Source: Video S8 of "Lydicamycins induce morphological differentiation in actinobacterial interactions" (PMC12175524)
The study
The authors grow actinobacteria isolated from Danish soil alone or in pairs on agar, and use timelapse imaging, mass spectrometry imaging, gene inactivation and transcriptomics to ask what the secondary metabolites of Streptomyces sp. P9-2B2, including the lydicamycins, do.

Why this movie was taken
It shows a mutant of P9-2B2 grown alone. The first core polyketide synthase gene of the lydicamycin cluster, lyd60, carries a stop codon made by CRISPR base editing (lyd60-STOP). A companion movie shows the wild type alone. This is plain colour photography of a whole plate, with no fluorescent marker; the handwritten plate label appears mirrored. The medium is presumably potato dextrose agar at 30 °C, as in the paper's timelapse methods, which give one image every 60 min for 7-10 days. The caption says 10 days, but 168 hourly frames would be 7 days, so the exact span is unsure. No clock or scale bar is visible.

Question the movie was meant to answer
How does the mutant colony grow and change in appearance over time when no other strain is co-cultured with it?

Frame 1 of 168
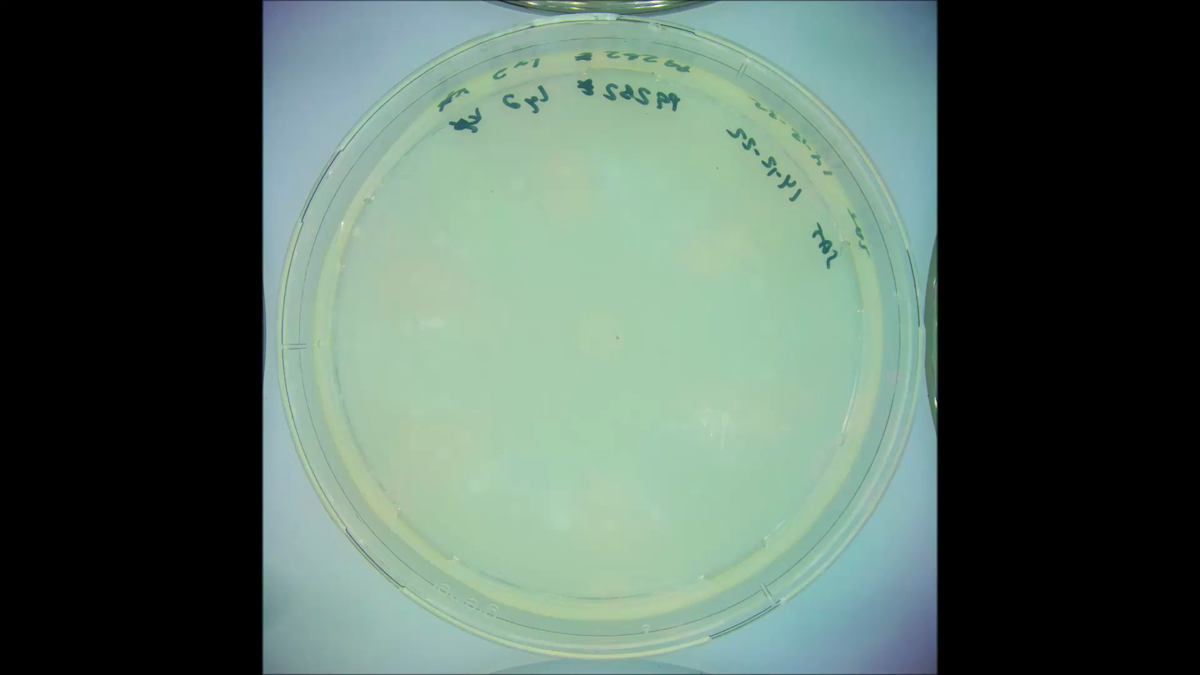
The organism is Streptomyces sp. P9-2B2, a filamentous soil actinobacterium, growing alone on nutrient agar. In streptomycetes generally, a spore germinates into hyphae that lengthen at their tips and branch, building a substrate mycelium that digests and penetrates the medium. Later, often as nutrients run down, hyphae rise into the air, and many of their compartments become spores. Antibiotic and pigment production commonly accompanies this switch.

In this mutant a stop codon cuts short the first core polyketide synthase of the lydicamycin pathway, so the assembly line should lack its first enzyme and make no lydicamycins. These are known as polyketide antibiotics active against Gram-positive bacteria. With no neighbour to inhibit, the plate asks whether the producer itself needs them to spread, raise aerial hyphae, pigment or sporulate, with the wild-type movie as the comparison.

At the start there is no established colony. A faint, round, slightly paler patch at the plate centre is probably the spotted inoculum, most likely spores, still too sparse to scatter much light. The surrounding agar shows no clear growth, aerial mycelium or diffusing pigment. The cells may be dormant or already germinating; whole-plate photography cannot resolve single hyphae, so visible growth will lag behind germination.

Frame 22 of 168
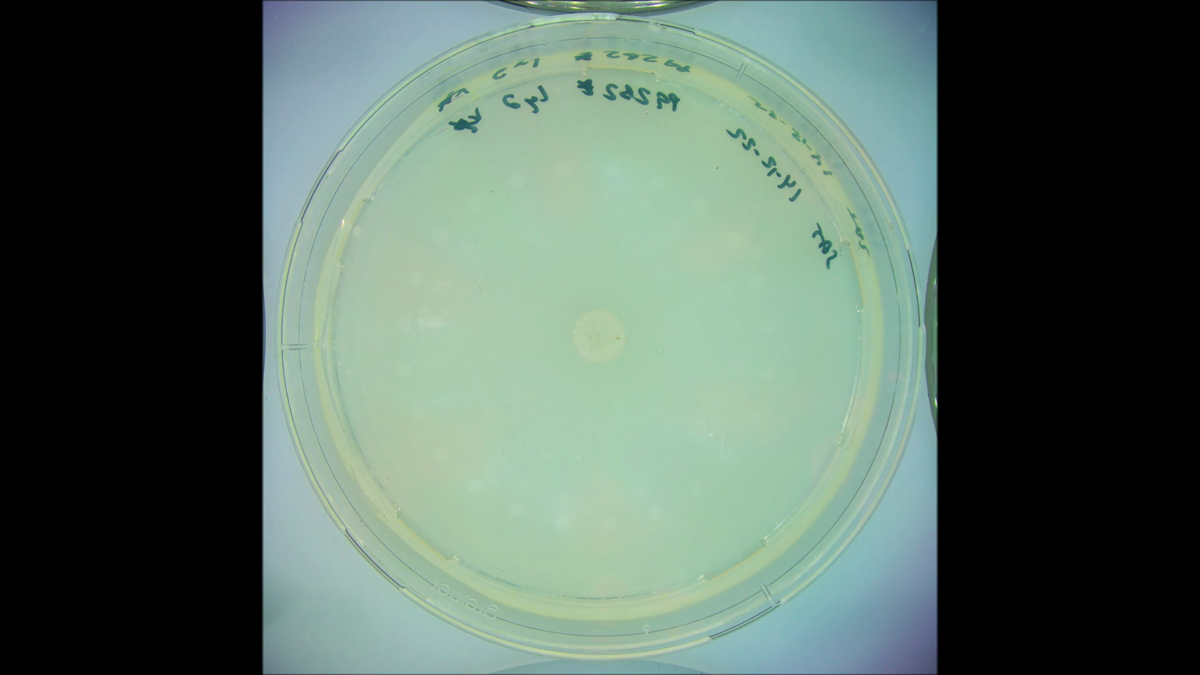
The mutant spores have germinated and are building a substrate mycelium, which confirms that the central patch was the inoculum. Over roughly 21 h, if the frames are hourly, the barely visible patch becomes an even, pale, opaque disc. It is faint for about the first 8 frames, clearer by frame 11, and then steadily denser. That lag fits spores swelling, germinating and branching before there are enough hyphae to scatter much light.

The disc thickens far more than it widens: its edge stays close to the original spot. Each young mycelium is probably branching and filling the gaps between crowded neighbours, with only the outermost tips free to advance onto fresh agar. This dense network gives the colony a large surface for secreting enzymes and absorbing nutrients.

Lydicamycins are therefore not needed for germination or early vegetative growth, assuming the mutation blocks their production. No distinct white aerial layer or diffusing pigment has appeared, so the colony still looks mainly vegetative.

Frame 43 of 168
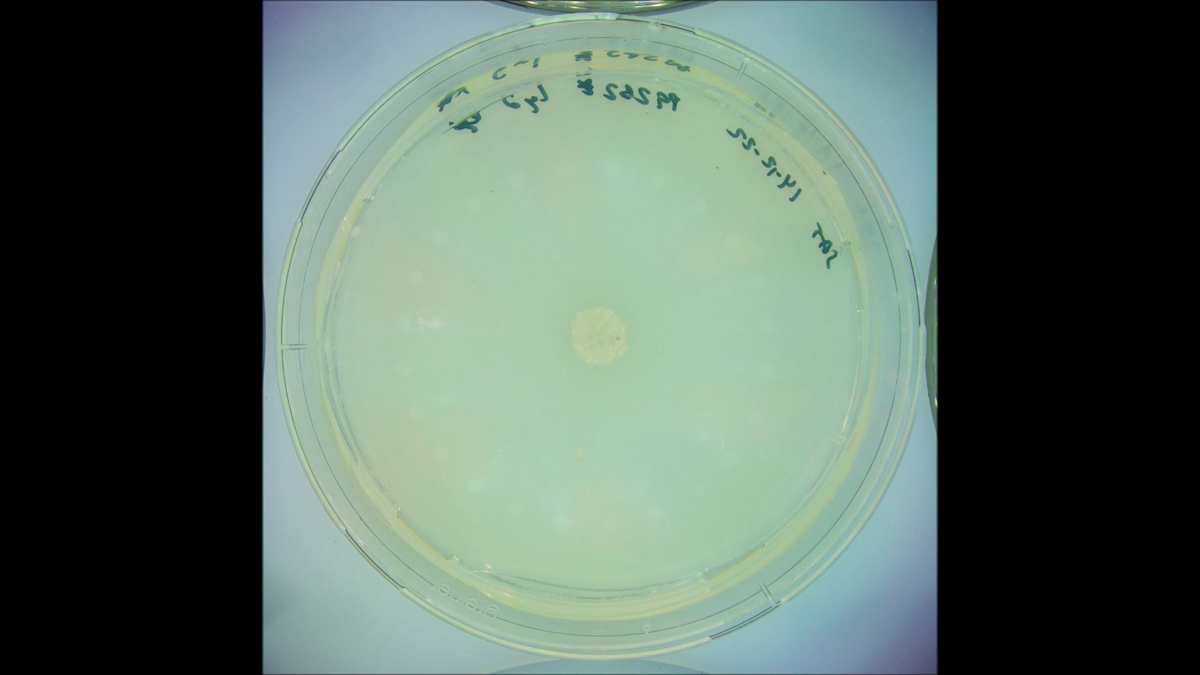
The mutant colony is maturing from a smooth lawn into a thick, textured mycelium while its rim creeps outward. Its diameter grows by only about a tenth over 21 frames, perhaps 15-20 µm of radial advance per hour if this is a standard 90 mm dish imaged hourly. Most new biomass therefore seems to go into thickening, probably because only the outermost hyphal tips reach unused agar while branches inside compete for the same space and nutrients.

The surface turns granular from around frame 33, and the colony now carries pale flecks and a slightly scalloped margin. Crowded hyphae may be buckling the mycelium upward, or the flecks may be the first tufts of aerial hyphae; this resolution cannot separate the two. No continuous white or powdery layer marks full aerial growth or sporulation. A faint yellowish fringe borders the colony, possibly sparse hyphae or a secreted product, but it is too weak to call pigment.

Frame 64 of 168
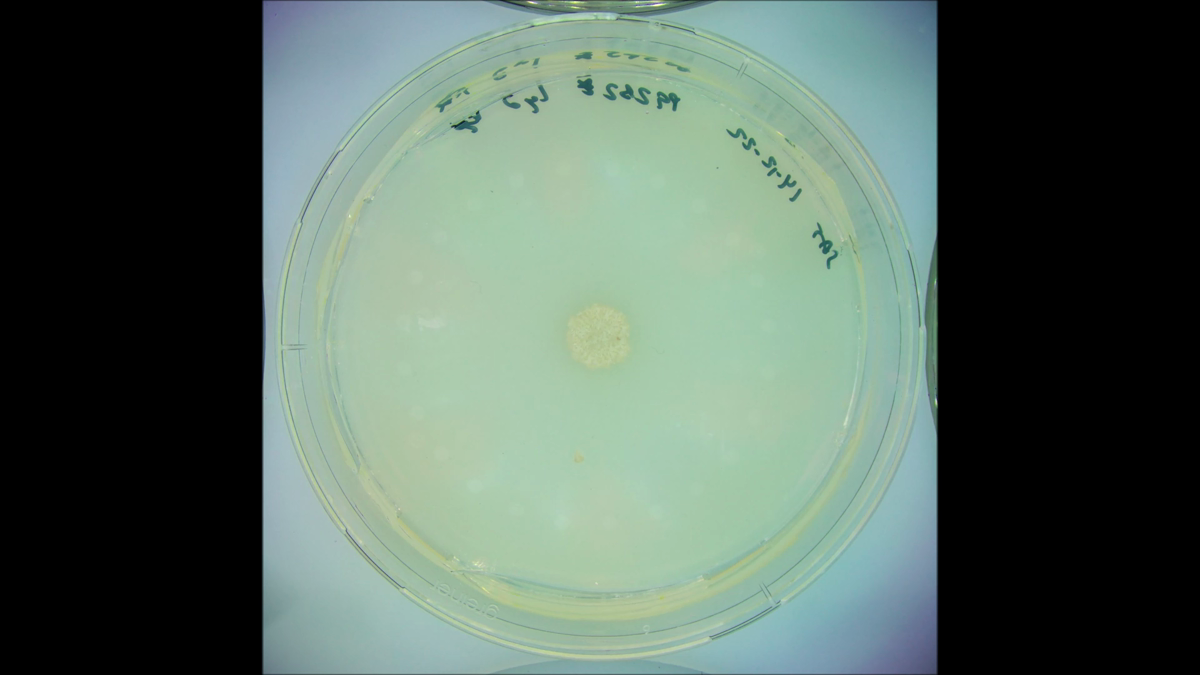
The mutant colony keeps advancing slowly while its mycelium becomes more deeply textured. Its diameter grows by another tenth or so, giving radial growth of roughly 20 µm per hour under the earlier assumptions about dish size and timing. This steady pace suggests that hyphal tips at the rim still have enough nutrients to extend.

Behind the rim, separate flecks have merged into a fine maze of pale ridges and darker gaps. That pattern favours wrinkling, probably because hyphae growing in a confined, agar-anchored mat push it upward, though short aerial tufts could add to it. With no continuous white or powdery layer, full aerial growth and sporulation are still not evident. The yellowish fringe persists without clear spread of pigment.

A tiny tan colony appears well away from the main one, faint by about frame 50 and clearer afterwards. It may come from a stray mutant spore, since a lone founder takes longer to become visible than a dense spot, or from a contaminant; its identity cannot be told here.

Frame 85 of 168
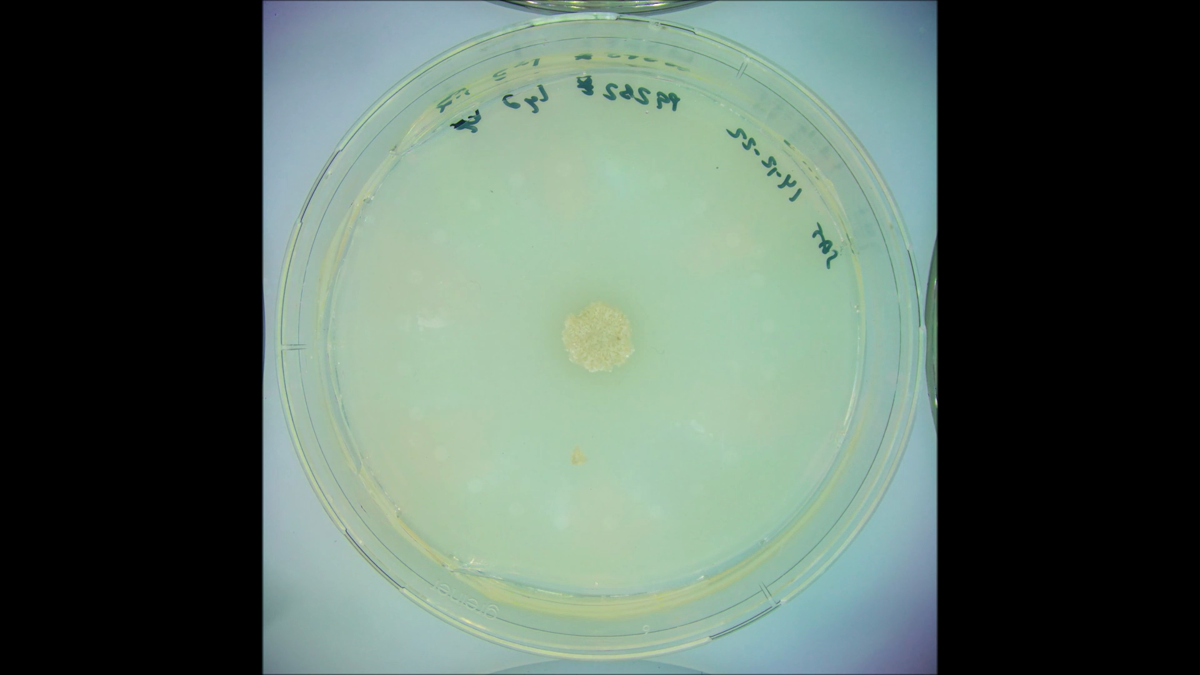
The mutant colony is still spreading, but more slowly and less evenly. It widens by only about 5%, roughly 10 µm of radial advance per hour against 15-20 before. Most of that gain lies on the side facing the small tan colony and along one adjoining flank, while the far edge hardly moves and the scalloped margin deepens into rounded lobes. Probably some groups of hyphal tips are reaching fresh nutrients first, while the indentations between them lag; outward folding of the thick mat could add to this.

The fringe has broadened into a soft, darker, yellowish halo reaching well beyond the visible edge. Its smooth fade suggests a soluble product diffusing into the agar, perhaps a pigment or other metabolite, though sparse submerged hyphae remain possible. If it is a metabolite, losing lydicamycins has not silenced all secretion.

Small bright points appear on the lobes from about frame 74 and are clearest at the end. They may be first aerial tufts, exudate droplets or glinting folds. No continuous powdery layer shows sporulation. The distant tan colony has enlarged by about half in diameter, confirming live growth but not its identity.

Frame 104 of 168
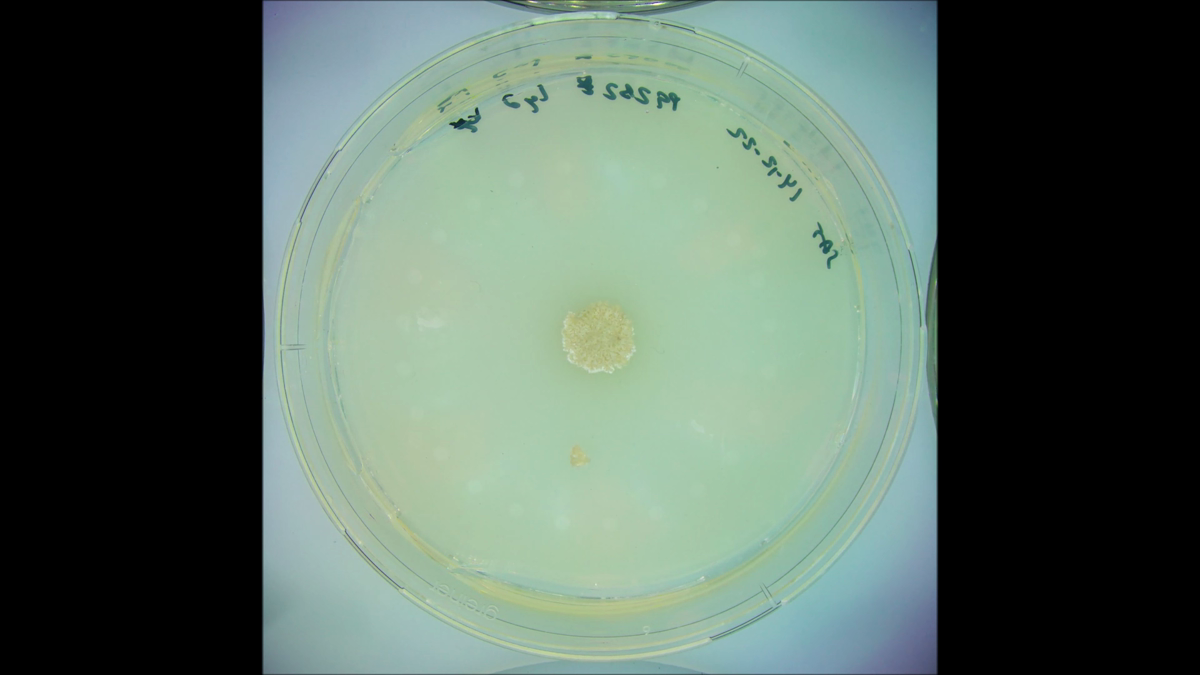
The mutant colony is probably adding development to its slow spreading, raising its first aerial hyphae along the rim. The bright points seen earlier on the lobes have persisted, multiplied and joined into a white, tufted border, clear from about frame 91, which favours aerial growth over exudate droplets or glinting folds. In other streptomycetes, aerial hyphae look white because their water-repellent coat keeps air between them, scattering light.

The border is strongest on the side facing the small tan colony and patchy opposite; uneven lighting may exaggerate this. The diameter grows by about 5%, or 12-13 µm of radial advance per hour, much the same as over the previous interval. The rim therefore starts its tufts without a further drop in outward extension, so substrate tips and probable aerial hyphae seem to be fed together.

The interior stays tan and wrinkled, and spores cannot be resolved. If the border is aerial mycelium, lydicamycins are not strictly needed to start it, though timing needs the wild type. The halo deepens and reaches further into the agar, consistent with continued secretion, and the small colony keeps enlarging.

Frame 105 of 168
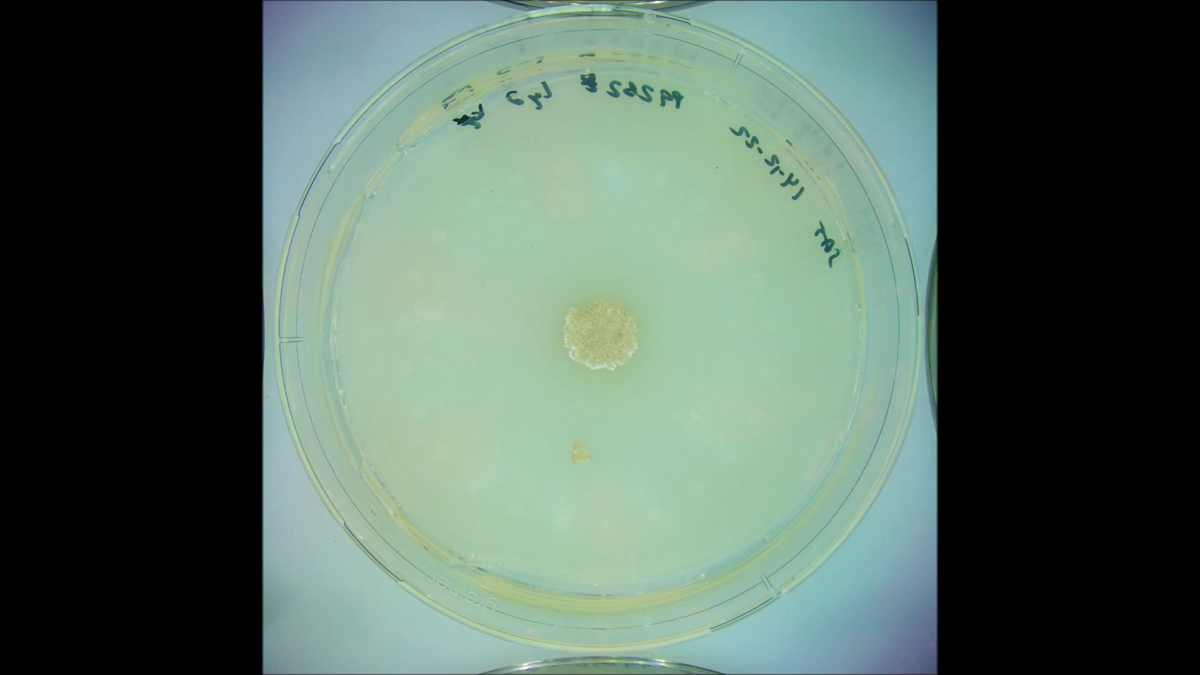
The mutant colony did not visibly grow or develop over this single frame. Its diameter, wrinkled tan interior, white tufted border and halo are essentially the same. The whole plate, label included, has shifted slightly and the agar's tint has changed, so the dish was probably handled or the recording restarted, and the interval may be longer than an hour. Any pause was short, because at the recent 12-13 µm per hour a gap of many hours would have widened the colony measurably.

That fits slow development, in which an hour or so of tip extension is too small to see here. The border keeps its strong and weak sectors after the shift, which fits tufts fixed to particular lobes, probably aerial hyphae, although so small a move cannot exclude uneven lighting. The small tan colony is essentially unchanged and still shows no white border. If it is the same strain, it may simply be younger, but its identity remains unknown.

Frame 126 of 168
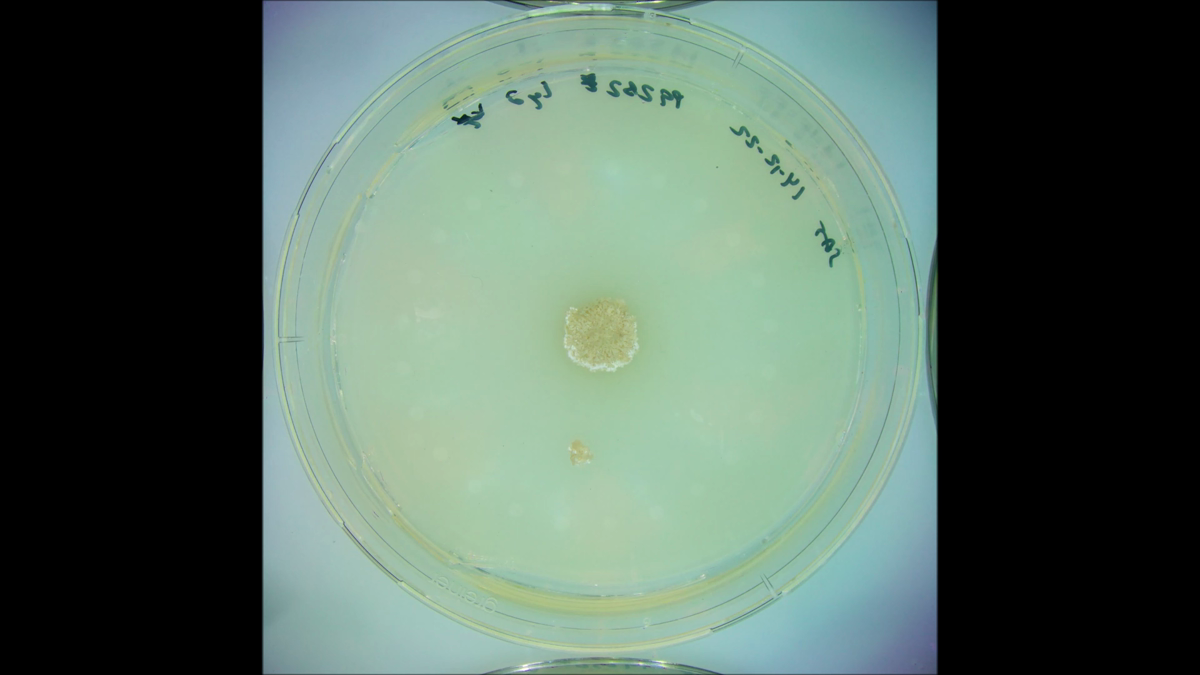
The mutant colony is now thickening its aerial layer while outward growth falls to its slowest. The white border gradually becomes broader and more continuous on the side facing the small tan colony and along the adjoining flank, yet the diameter gains only about 2-4%. That is perhaps 7-10 µm of radial advance per hour under the earlier assumptions, about half the early vegetative pace. A band that thickens on fixed lobes is hard to explain by lighting alone, so aerial hyphae become more likely.

The opposite edge stays mostly tan and the wrinkled interior stays tan while darkening a little, so development is local rather than colony-wide. Rim hyphae probably have better access to fresh nutrients for building aerial branches; neither the cause of the one-sidedness nor spores can be seen. The halo deepens and spreads, consistent with continued secretion of a diffusible, non-lydicamycin product.

The small colony also begins to change. White tufts appear on it by about frame 115 and form distinct patches by frame 126, on mycelium that is still tan elsewhere. These are probably its first aerial hyphae, about 25-40 frames after those of the main colony, which would fit a younger colony of the same strain without proving it.

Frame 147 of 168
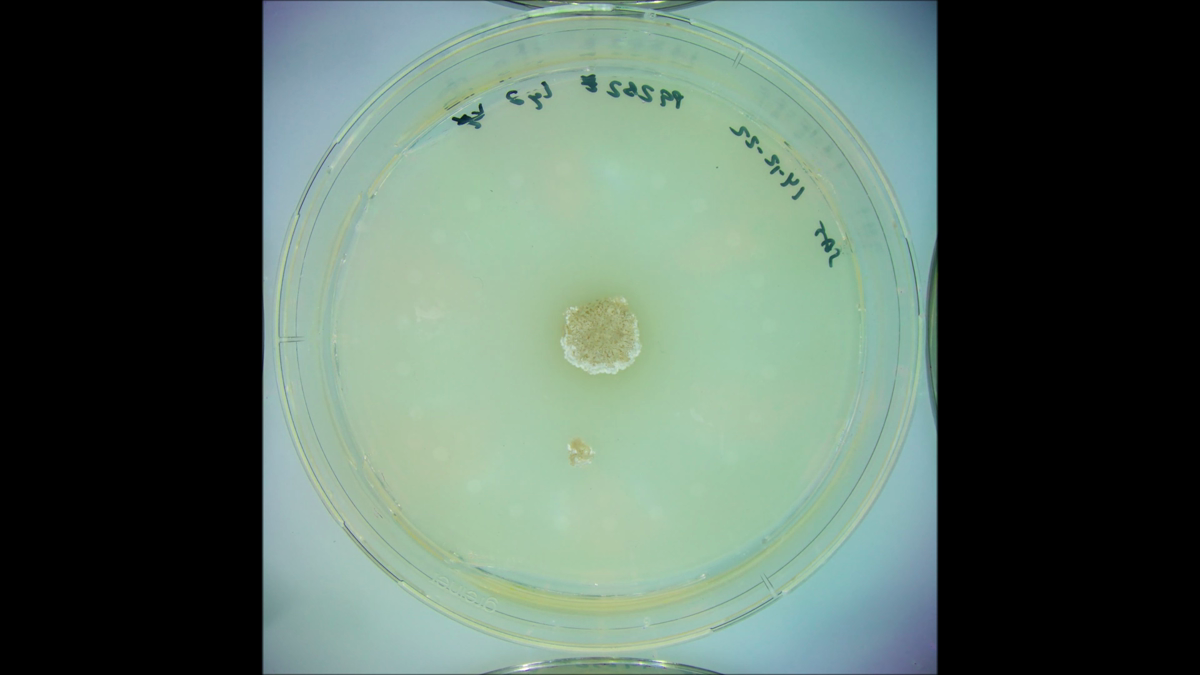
The mutant colony is extending its aerial layer and widening faster again. It gains about 5% in diameter, 12-13 µm of radial advance per hour under the earlier assumptions. Almost all of this gain lies where the white border has gradually become a broad, fluffy band, while the opposite edge hardly moves. Substrate tips on the growing side may be advancing, or aerial hyphae may be arching outward over the agar.

White tufts now also mark a corner of the opposite rim, so that side can develop too, only later; the flatter edge beside it stays tan. Brown pits stand out between the interior ridges, perhaps from pigment accumulating or wrinkles deepening. Toward the end the interior also begins to lose its tan colour, an early greying that could be thin aerial growth or the start of spore pigmentation. The stronger halo supports continued secretion.

The small colony's white tufts spread to more of its edge, so its probable aerial growth is advancing too. Nothing at this scale shows mature spores.

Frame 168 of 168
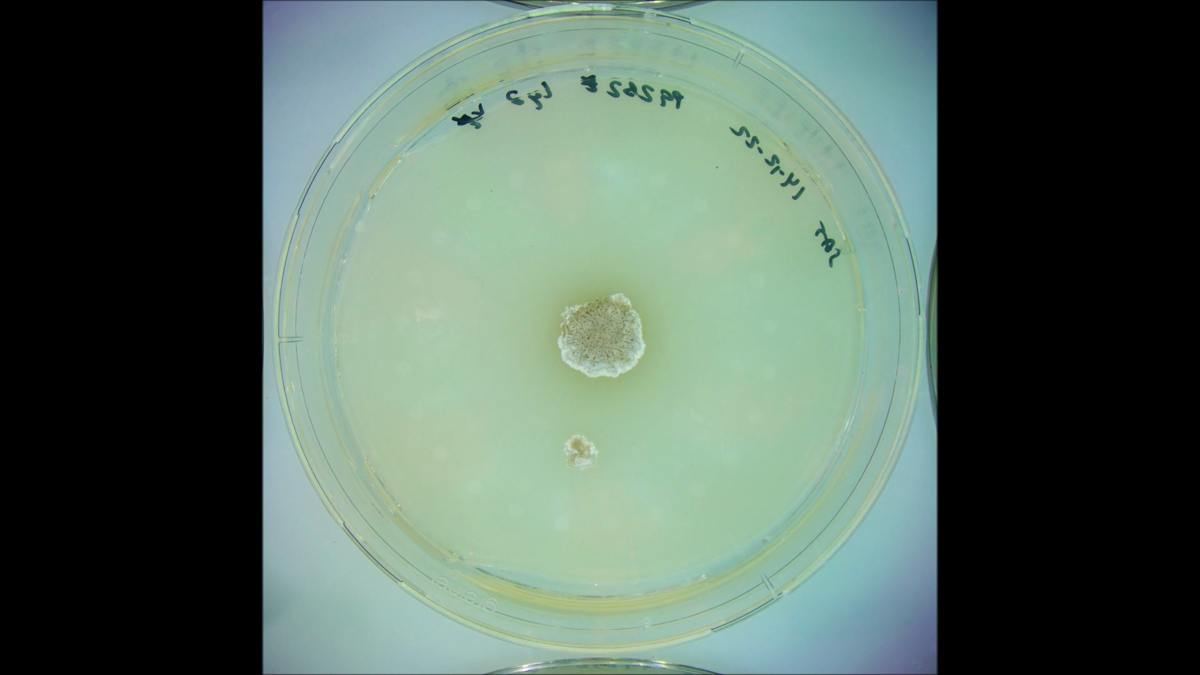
The mutant colony is now extending development into its interior, where a grey bloom gradually replaces the tan of the ridges, most clearly by the end. The centre becomes greyer and darker rather than whiter, unlike the bright rim. Short aerial hyphae over dark substrate mycelium could give this, and so could early spore pigment; spores cannot be resolved. In another lydicamycin producer, S. lydicamycinicus, aerial mycelium is white to grey (PMC7143880).

The white rim thickens as the diameter gains about 8%, near 20 µm of radial advance per hour under the earlier assumptions and the fastest since the early vegetative stage. Growth is no longer confined to the white side: the tufted corners of the opposite rim also push outward, though the flat edge between them stays mostly tan. The halo darkens most quickly now, so secretion probably continues.

The small colony's white tufts now surround most of it, strengthening the case for a later-starting colony of the same strain. Spreading, probable aerial growth and secretion thus all proceed without lydicamycins, assuming the stop codon works. They differ strikingly from the wild-type movie, where the lawn whitens from its centre outward over about frames 26-33, though that spot was already dense at the start.

